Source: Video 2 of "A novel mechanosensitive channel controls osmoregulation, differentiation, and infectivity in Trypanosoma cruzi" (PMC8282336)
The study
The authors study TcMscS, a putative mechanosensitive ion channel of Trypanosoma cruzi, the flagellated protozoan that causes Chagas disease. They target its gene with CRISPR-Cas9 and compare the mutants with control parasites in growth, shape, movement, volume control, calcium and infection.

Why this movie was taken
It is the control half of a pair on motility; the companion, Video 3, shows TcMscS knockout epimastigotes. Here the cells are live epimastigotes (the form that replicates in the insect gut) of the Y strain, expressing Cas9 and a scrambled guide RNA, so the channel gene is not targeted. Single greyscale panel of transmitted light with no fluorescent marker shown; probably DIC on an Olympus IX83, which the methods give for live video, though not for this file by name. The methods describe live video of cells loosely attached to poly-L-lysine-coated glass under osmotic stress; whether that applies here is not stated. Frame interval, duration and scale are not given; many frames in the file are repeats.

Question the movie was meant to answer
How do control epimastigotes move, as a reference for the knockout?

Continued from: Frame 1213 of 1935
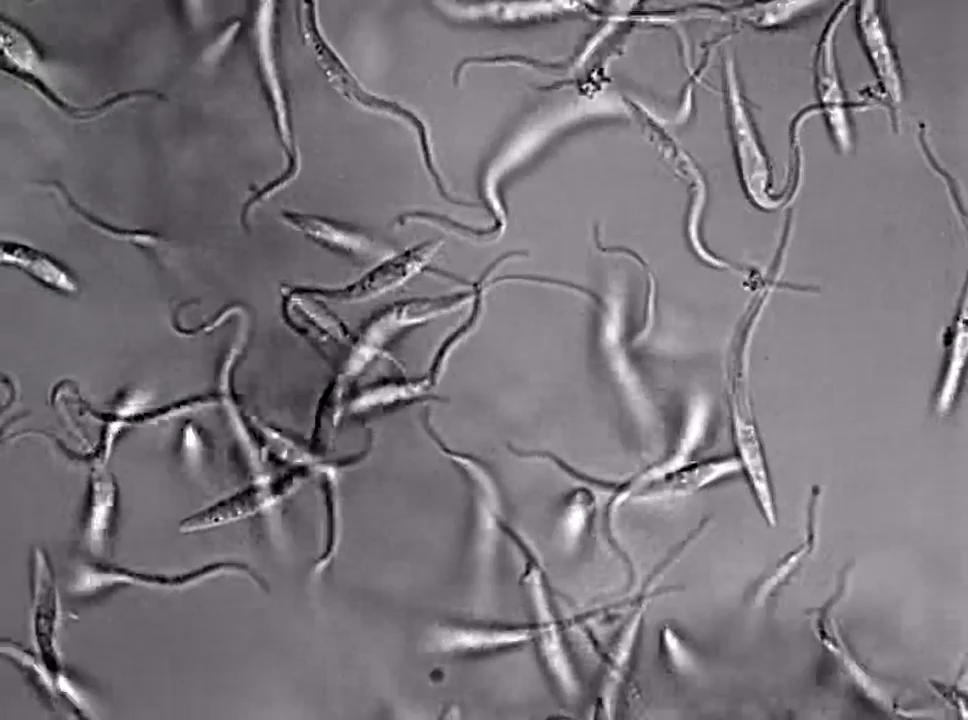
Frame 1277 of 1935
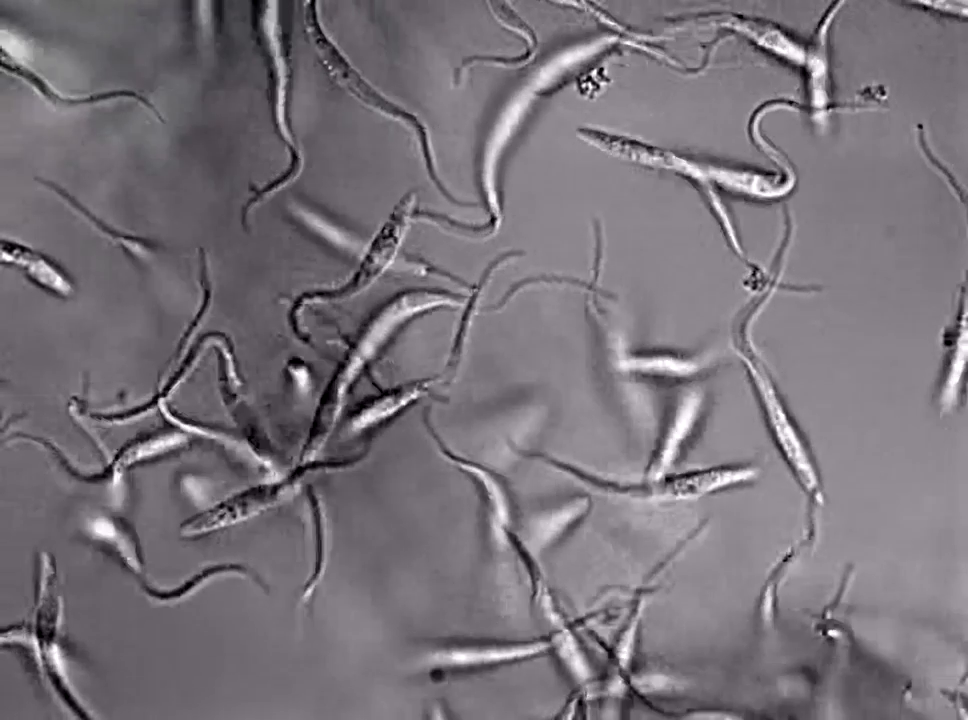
The epimastigotes keep making large swings about held flagella, and the thick arched cell in the upper centre joins them. Its body sweeps down and away from the granular clump, lower end extending as it goes, then returns above nearly the same contact. Dynein-driven bending probably powers the sweep, while elastic recoil or pulling neighbours may help return it. A thin process still trails from its far end, so two flagella or an overlapping cell remain possible.

At the small clump, the anchored cell swings its body upright, then lays it across the neighbour with the deeply hooked flagellum. To its lower right, the long cell bends and brings its posterior to another cell's flagellar tip, where it stays for the rest of the interval. This is probably adhesion or simple alignment, not division, because the two met from separate positions.

In the left group, two flagella now lie where I followed one. The first extends beyond its usual end point while its shaft still passes over or near that spot, so the contact may slip along the flagellum or lie short of the tip; the second, a hairpin, runs to the left-hand cluster.

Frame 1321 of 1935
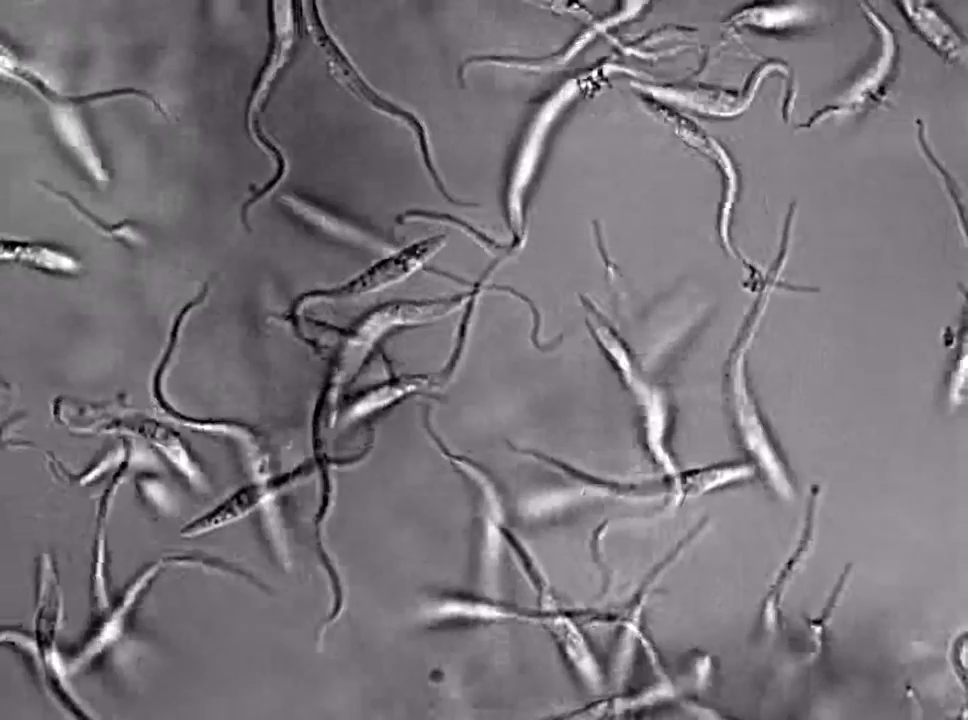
The left group is now resolved into two held cells. The one crossing the dark-bodied epimastigote keeps its body near the crossing while its flagellum passes from nearly straight to a hook, folds back at its end, then straightens and curves into an S, its distal part staying close to the same spot throughout. The second flagellum, a hairpin ending at the left-hand cluster, separates from it early. Dynein probably bends both, each between a contact near the tip and a body that is also resting on neighbours or glass.

Other contacts prove loose. The long cell at right swings its posterior off the neighbour's flagellar tip, which stays put, favouring brief alignment over adhesion between them. At upper right, the deep U opens into an arch and parts of it leave focus, but the flagellum still leads toward its clump, so this is another reversible bend.

In the open centre, a granular body swings steeply into focus. In the frames where its flagellum is visible it reaches toward the neighbour on the right, so this cell is separate from the one anchored at the small clump. It is still a slender spindle.

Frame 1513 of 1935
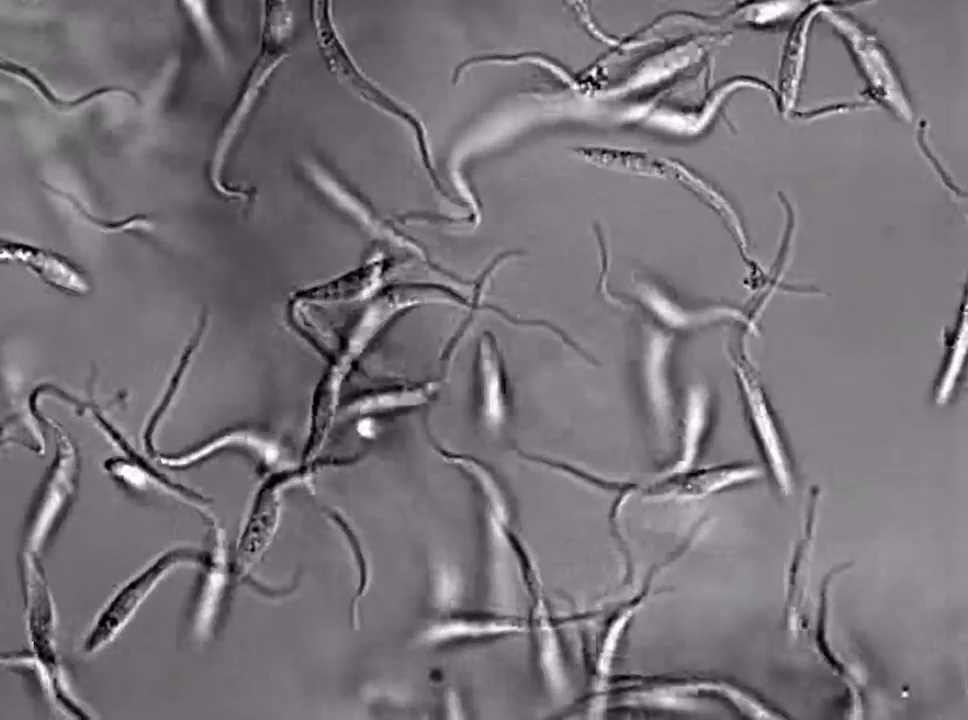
The epimastigotes continue to swing around held flagella, and the thick arched cell now shows where its hold probably lies. Its body rises out of focus and turns away from the granular clump, which stays put. Late in the interval, the kink at its lower end slides toward the flagellar tip while the tip itself hardly moves. What I called its lower contact is therefore more likely a sharp flagellar bend, with the hold nearer the tip. Dynein sliding probably bends the axoneme there, though pull from the turning body could contribute.

The cell anchored at the small clump swings its body sideways, back up and then sideways again without leaving, as reversible bending around one hinge would produce. At upper right, a flagellum keeps reaching its clump through a sharp bend, so that contact persists as well.

In the left group, the dark-bodied epimastigote appears to pivot downward at the crossing. Bodies in focus remain slender, so these large excursions occur without obvious swelling.

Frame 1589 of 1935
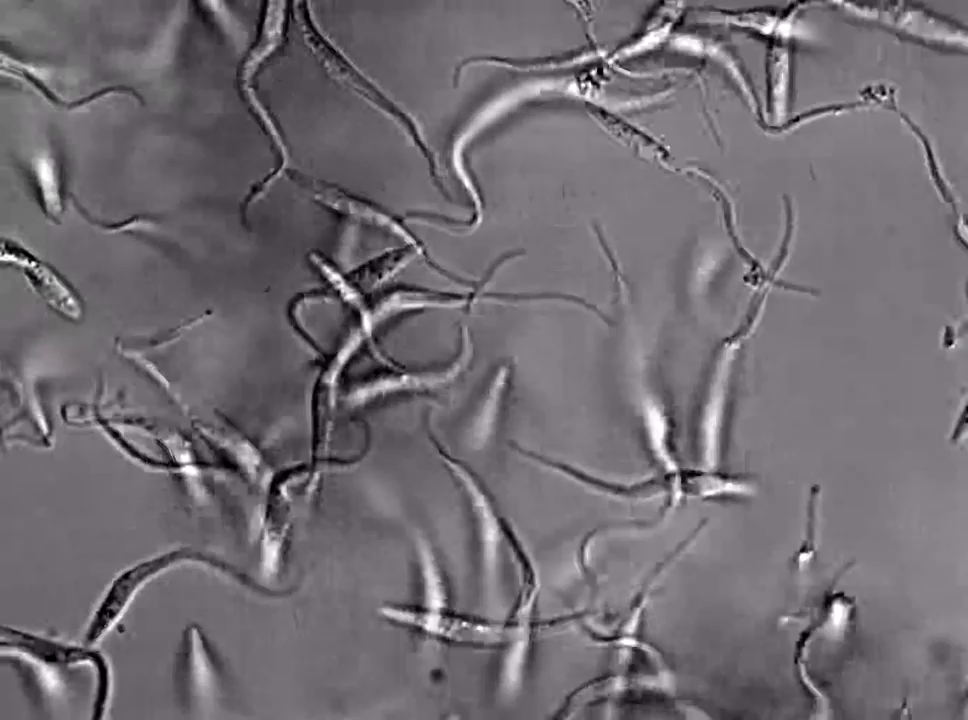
The left group repeats its tip-hinged pattern. The flagellum of the cell at the crossing reaches left, tilts out of focus, returns upright, forms an S and ends sharply bent, and in nearly every in-focus pose its end lies at the same spot. Its body leans with each pose and stays over the crossing. Dynein probably drives these bends, and the held end turns their thrust into rotation; the brief loss of focus leaves some doubt that it is one cell throughout.

The same arrangement persists elsewhere. In the open centre, the fine filament keeps its fixed end but straightens into a body that now hangs down to the cell below, while the neighbouring spindle tips out of focus beneath the small clump. The cell anchored at that clump swings its body up and back without leaving. At upper right, the flagellum still reaches its clump through the sharp bend.

The lower-right cell turns end-on, so its apparent shortening is probably tilt rather than rounding.

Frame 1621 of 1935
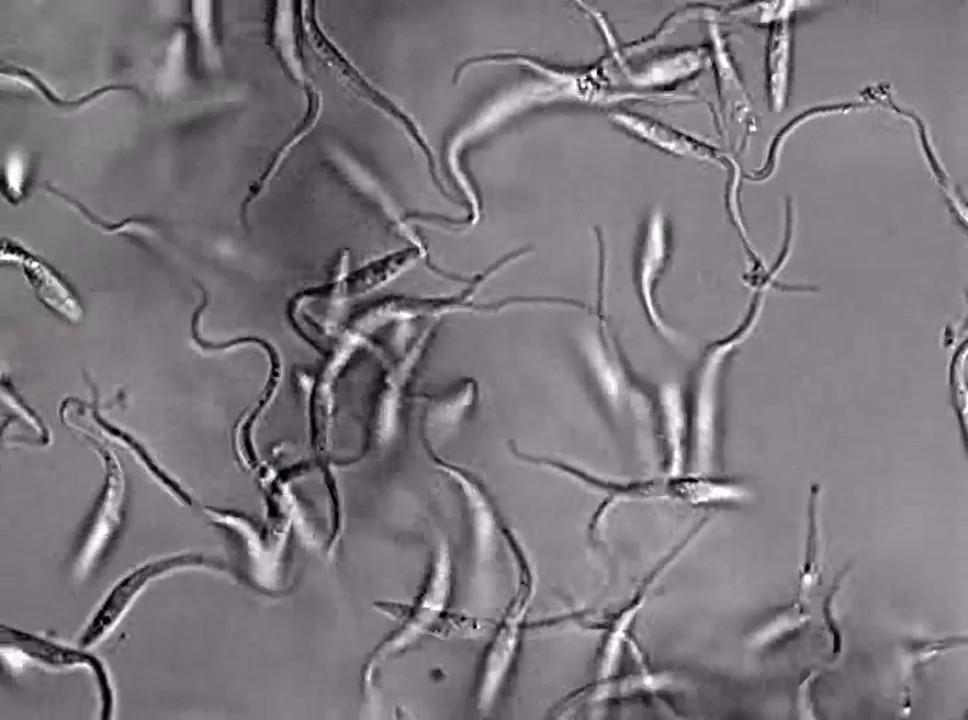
The tip-held epimastigote in the left group makes another full swing, strengthening that reading. Its body stays at the crossing while its flagellum goes from sharply bent to hooked, rises out of focus with the body, then returns upright with at least two opposing bends that continue into the granular body, the flagellar end again close to its old spot. Dynein sliding in the axoneme probably makes these bends. The attached part of the flagellum can flex the microtubule-supported body too, so a tethered cell rocks rather than advances. A second flagellum appears below the same crossing and changes curvature, probably from a neighbour; the loss of focus again leaves some doubt about identity.

Other tip-held cells do the same. At the left-hand cluster, one body swings down while its flagellar end stays. At upper right, the sharp bend opens into a rounded U with its end still on the clump, so that kink is a reversible bend, not damage. In the open centre, the blurred disc resolves into a slender spindle with a curved flagellum, favouring tilt over swelling.

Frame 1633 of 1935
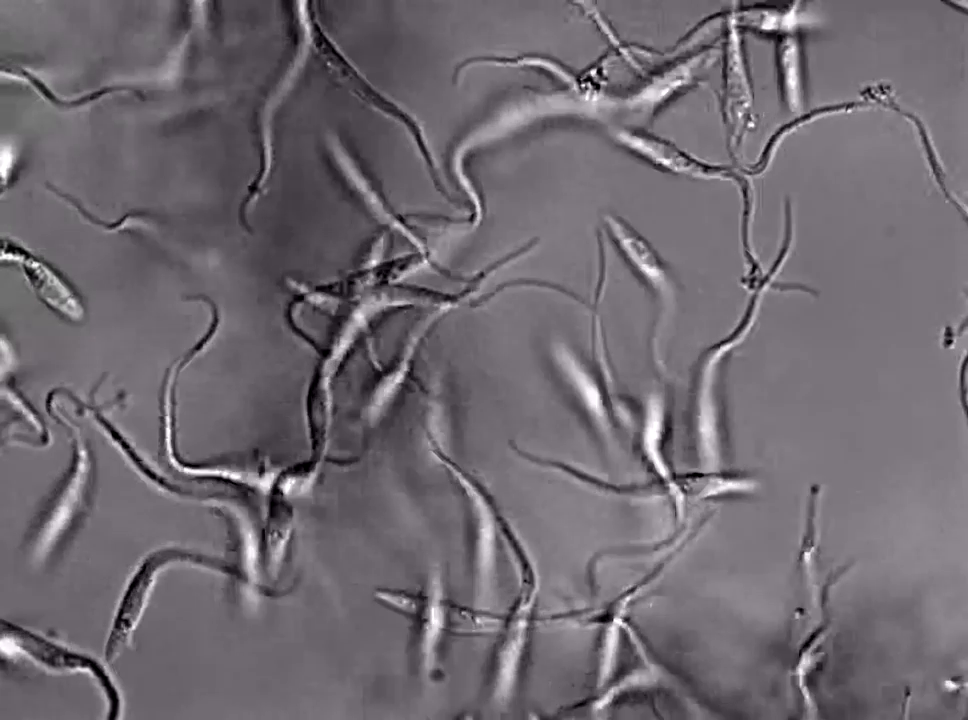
The tip-held epimastigote in the left group drops from its upright S into an L. Its body leans from the same crossing until it lies nearly flat, while its flagellum turns sharply upward and keeps a hooked tip at the old spot, and it then holds this pose. The corner probably lies near where body gives way to flagellum, where the stiffer, microtubule-corseted cell meets the more flexible axoneme; dynein sliding, perhaps with the glass resisting the body, would produce it.

Beneath the central horizontal cell, a flagellum flips its crossing point right, left and right again while its distal end stays close to one place, with its body rocking above. This repeats the alternating bends seen there before, though skipped frames hide the true beat rate.

In the open centre, a spindle swings its posterior to the fine filament's fixed end and comes into focus, slender and granular. A flagellum reaching from the left group to that filament bows from nearly straight to arched as its far end stays there, as a held flagellum would if beating or a shifting body slackened it.

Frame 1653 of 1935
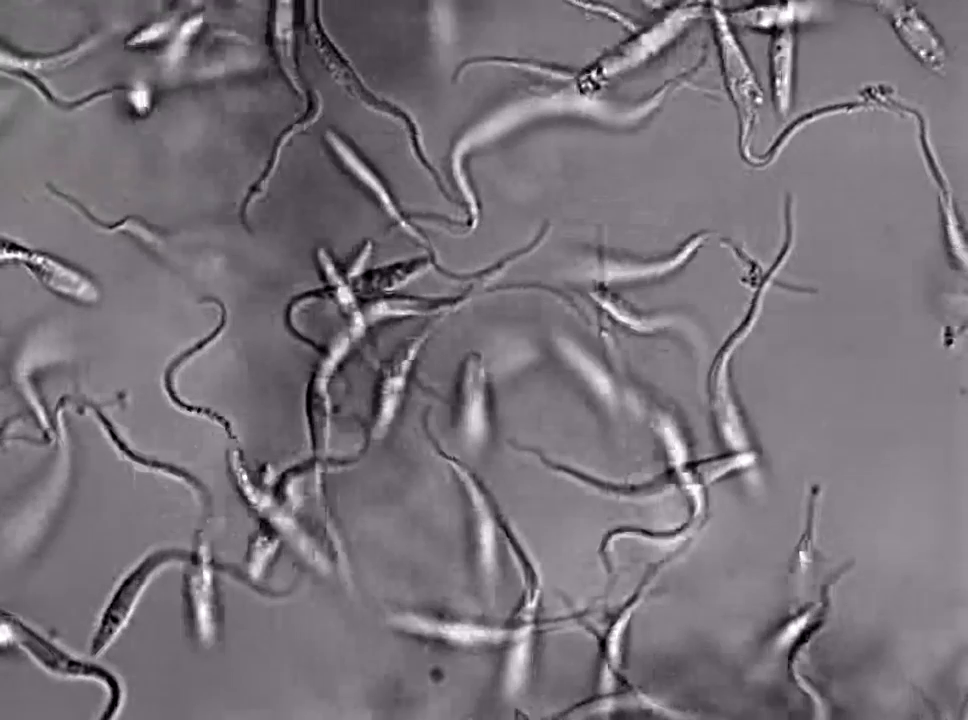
The epimastigote in the left group gives its plainest evidence of being held by its flagellar tip. Its hooked tip barely shifts while the L opens into an S, and by the end its body has swung through the crossing, the posterior pointing well beyond it. The crossing therefore does not pin the rear; the body only rests or rubs there, while the tip sits at the spot the flagellum has kept returning to. Dynein-driven bending between tip and body would swing the body.

At the small clump, the anchored cell makes one progressive sweep, its body dropping from above the clump to its left. Its flagellum straightens before arching again as the body leaves focus. The body tethered to the left-hand cluster instead swings upright, back and upright again.

In the open centre, the spindle's posterior leaves its former place and drops alongside the fine filament, so that alignment was not a stable hold.

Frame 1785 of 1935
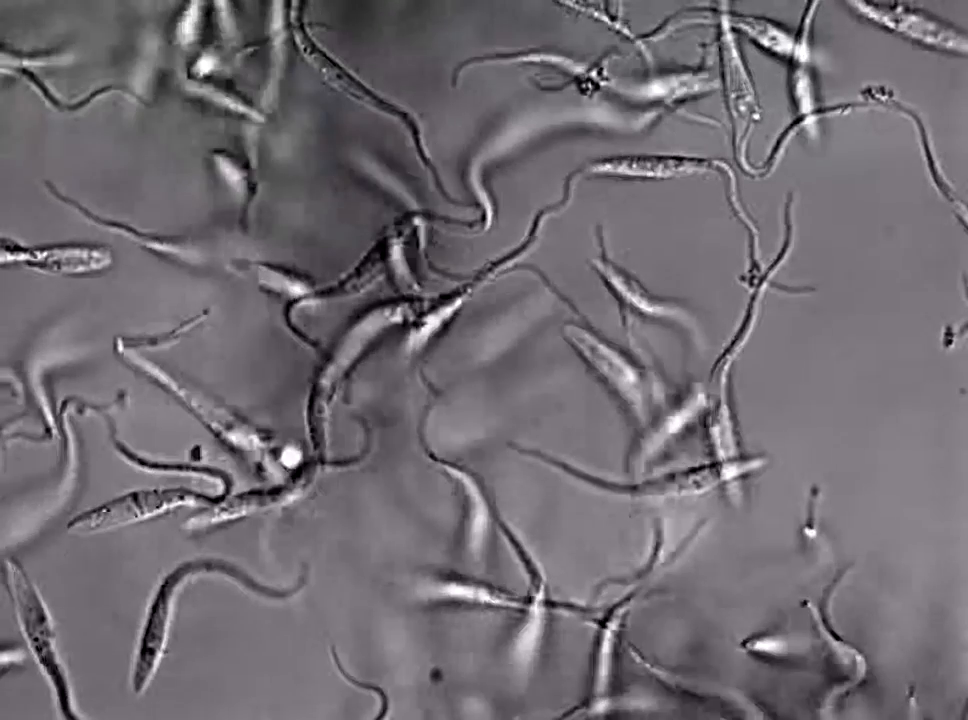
The epimastigote in the left group stays tip-held through its largest set of bends. Its flagellum passes from S to tight hook, hairpin, L and a near-straight line with a sharp distal corner, yet the tip stays close to one place while the posterior swings past the crossing and back. Dynein-driven bending probably reshapes the axoneme between the held tip and body, with elasticity and neighbouring cells affecting the return.

At the left-hand cluster, another cell folds its flagellum into a hairpin, extends, then folds again, carrying its body up and down around the same held end. Such reversals favour active bending over drift.

The cell at the small clump swings its body up toward the granular clump and back, still anchored. It ends horizontal, apparently with a flagellum at each end. The left one is probably a neighbour's from the left group: its free end had been visible nearby just before, favouring contact over late cytokinesis. Bodies in focus remain slender.

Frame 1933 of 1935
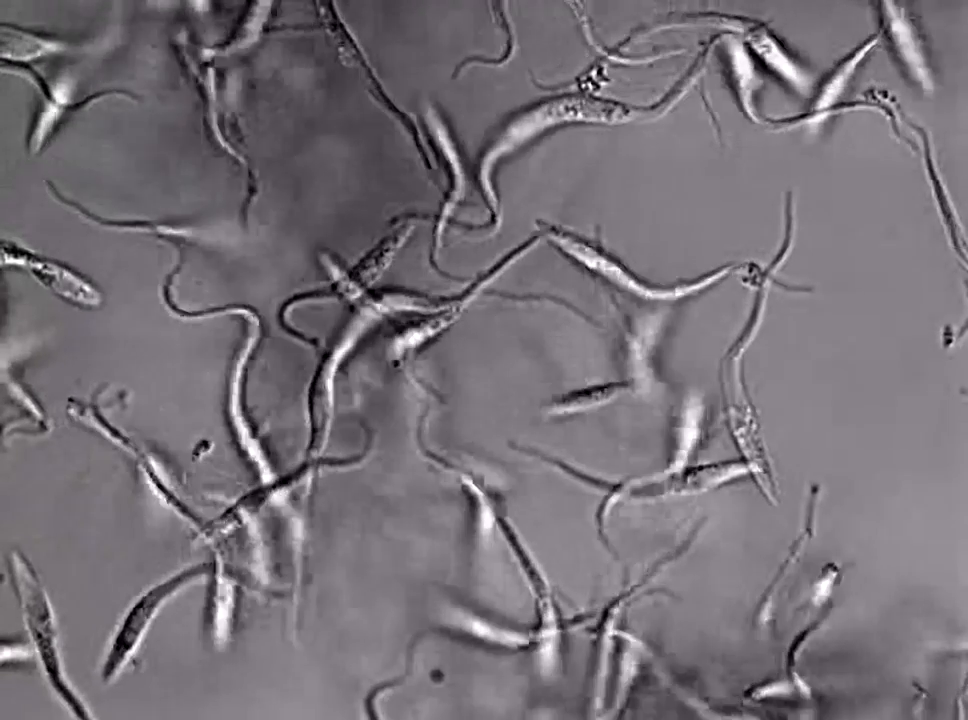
The epimastigote at the small clump now resolves last interval's question about its two apparent flagella. Its tapered posterior pulls clear of the left-hand flagellum, whose hooked end is briefly seen separately, then swings back against it while the cell's own flagellum stays at the clump. That supports contact between two cells over late cytokinesis.

In the left group, the long-lasting tip hold changes: the flagellum is lost from focus at times, and an S-shaped one appears with its end farther up, beside a neighbour's, while its shaft still passes near the old spot. The hold has probably slid along the flagellum or re-formed nearby, though another cell could have replaced the first. At the left-hand cluster, the hairpin opens almost straight, carrying the body toward the crossing, as dynein-driven unbending from a held tip would.

The thick arched cell tilts back into focus, slender and granular. To the end, these controls show vigorous, reversible bending with little net travel, so they are a better reference for flagellar activity than for swimming speed.

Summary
Epimastigotes move by dynein-driven bending of one flagellum, partly attached along a flexible, microtubule-supported body. Most of these cells are held at or near the flagellar tip, so bending swings the body around a hinge instead of carrying the cell away. From frame 1 to 69, bodies already swing past fixed tips, and two flagella share the small clump. That anchor persists to frame 1933, with its cell passing in and out of focus (back in view by 937). A contact beneath the central horizontal cell also lasts from the first frame, and a fixed filament end in the open centre recurs from about 585. One cell near the right edge lets go, travels more than a body length toward its flagellar end between about 713 and 813, and leaves by 937. In the left group, a flagellum makes hooks, hairpins and S-bends (585–1785) while its end keeps returning to one spot; the body rocks over a neighbour and swings past it at 1653. That end sometimes reaches beyond the spot (773–829, 1229–1277) and lies farther up by 1933. Bodies seen in focus stay slender; apparent rounding usually proves to be tilt. Times are frame numbers because the interval is unknown and frames repeat.

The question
The movie answers partly. Control epimastigotes beat vigorously, forming S-bends, hooks, hairpins and loops that repeatedly reverse, and their bodies pivot with little net travel (frames 69, 97, 1213, 1785, 1933). The only good example of forward progress is the right-edge cell, flagellum first; its tip is visibly free in several frames, so it was probably swimming rather than being pulled. Activity varies, with some cells hardly shifting for long periods. The movie therefore gives a qualitative reference for bending in attached cells. It cannot give swimming speed, beat frequency or wave direction, because adhesion dominates, scale and interval are missing, and sampled frames skip beats. It says nothing by itself about the channel. In the companion knockout movie, images four file frames apart are far more alike (mean correlation 0.87, against 0.40 here), which would fit weaker movement, but only if both were recorded at the same interval and with similar attachment.

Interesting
1. *Shared and lasting tip anchors.* Several flagella appear to hold the same small sites (1, 341, 1213), and one spot in the left group is reused through very different body poses. The flagellar tip is known to be prominent in the first steps of *T. cruzi* attachment to substrates [PMC6544316]; tips here may also deposit adhesive material or simply tangle. Persistent holding is fairly certain; the cause is not. Interference reflection imaging on coated and non-adhesive glass would test it.

2. *Reversible sharp bends.* The kink of the thick arched cell slides toward its tip by 1513, and the upper-right bend opens into a U by 1621. The paraflagellar rod's filament lattice differs between straight and bent flagella of epimastigotes [PMC2894934], so it may help tolerate such curvature near an anchor. I am confident of reversibility, not mechanism. High-speed imaging of free and held cells, with paraflagellar rod mutants, would separate active bending from elastic recoil.

3. *Processes at both ends of the thick arched cell.* These are visible from 341 and at 1933, and could be two flagella in late cytokinesis or overlap with a neighbour. Confidence is low. Staining DNA, kinetoplasts and flagella in z-stacks would decide.

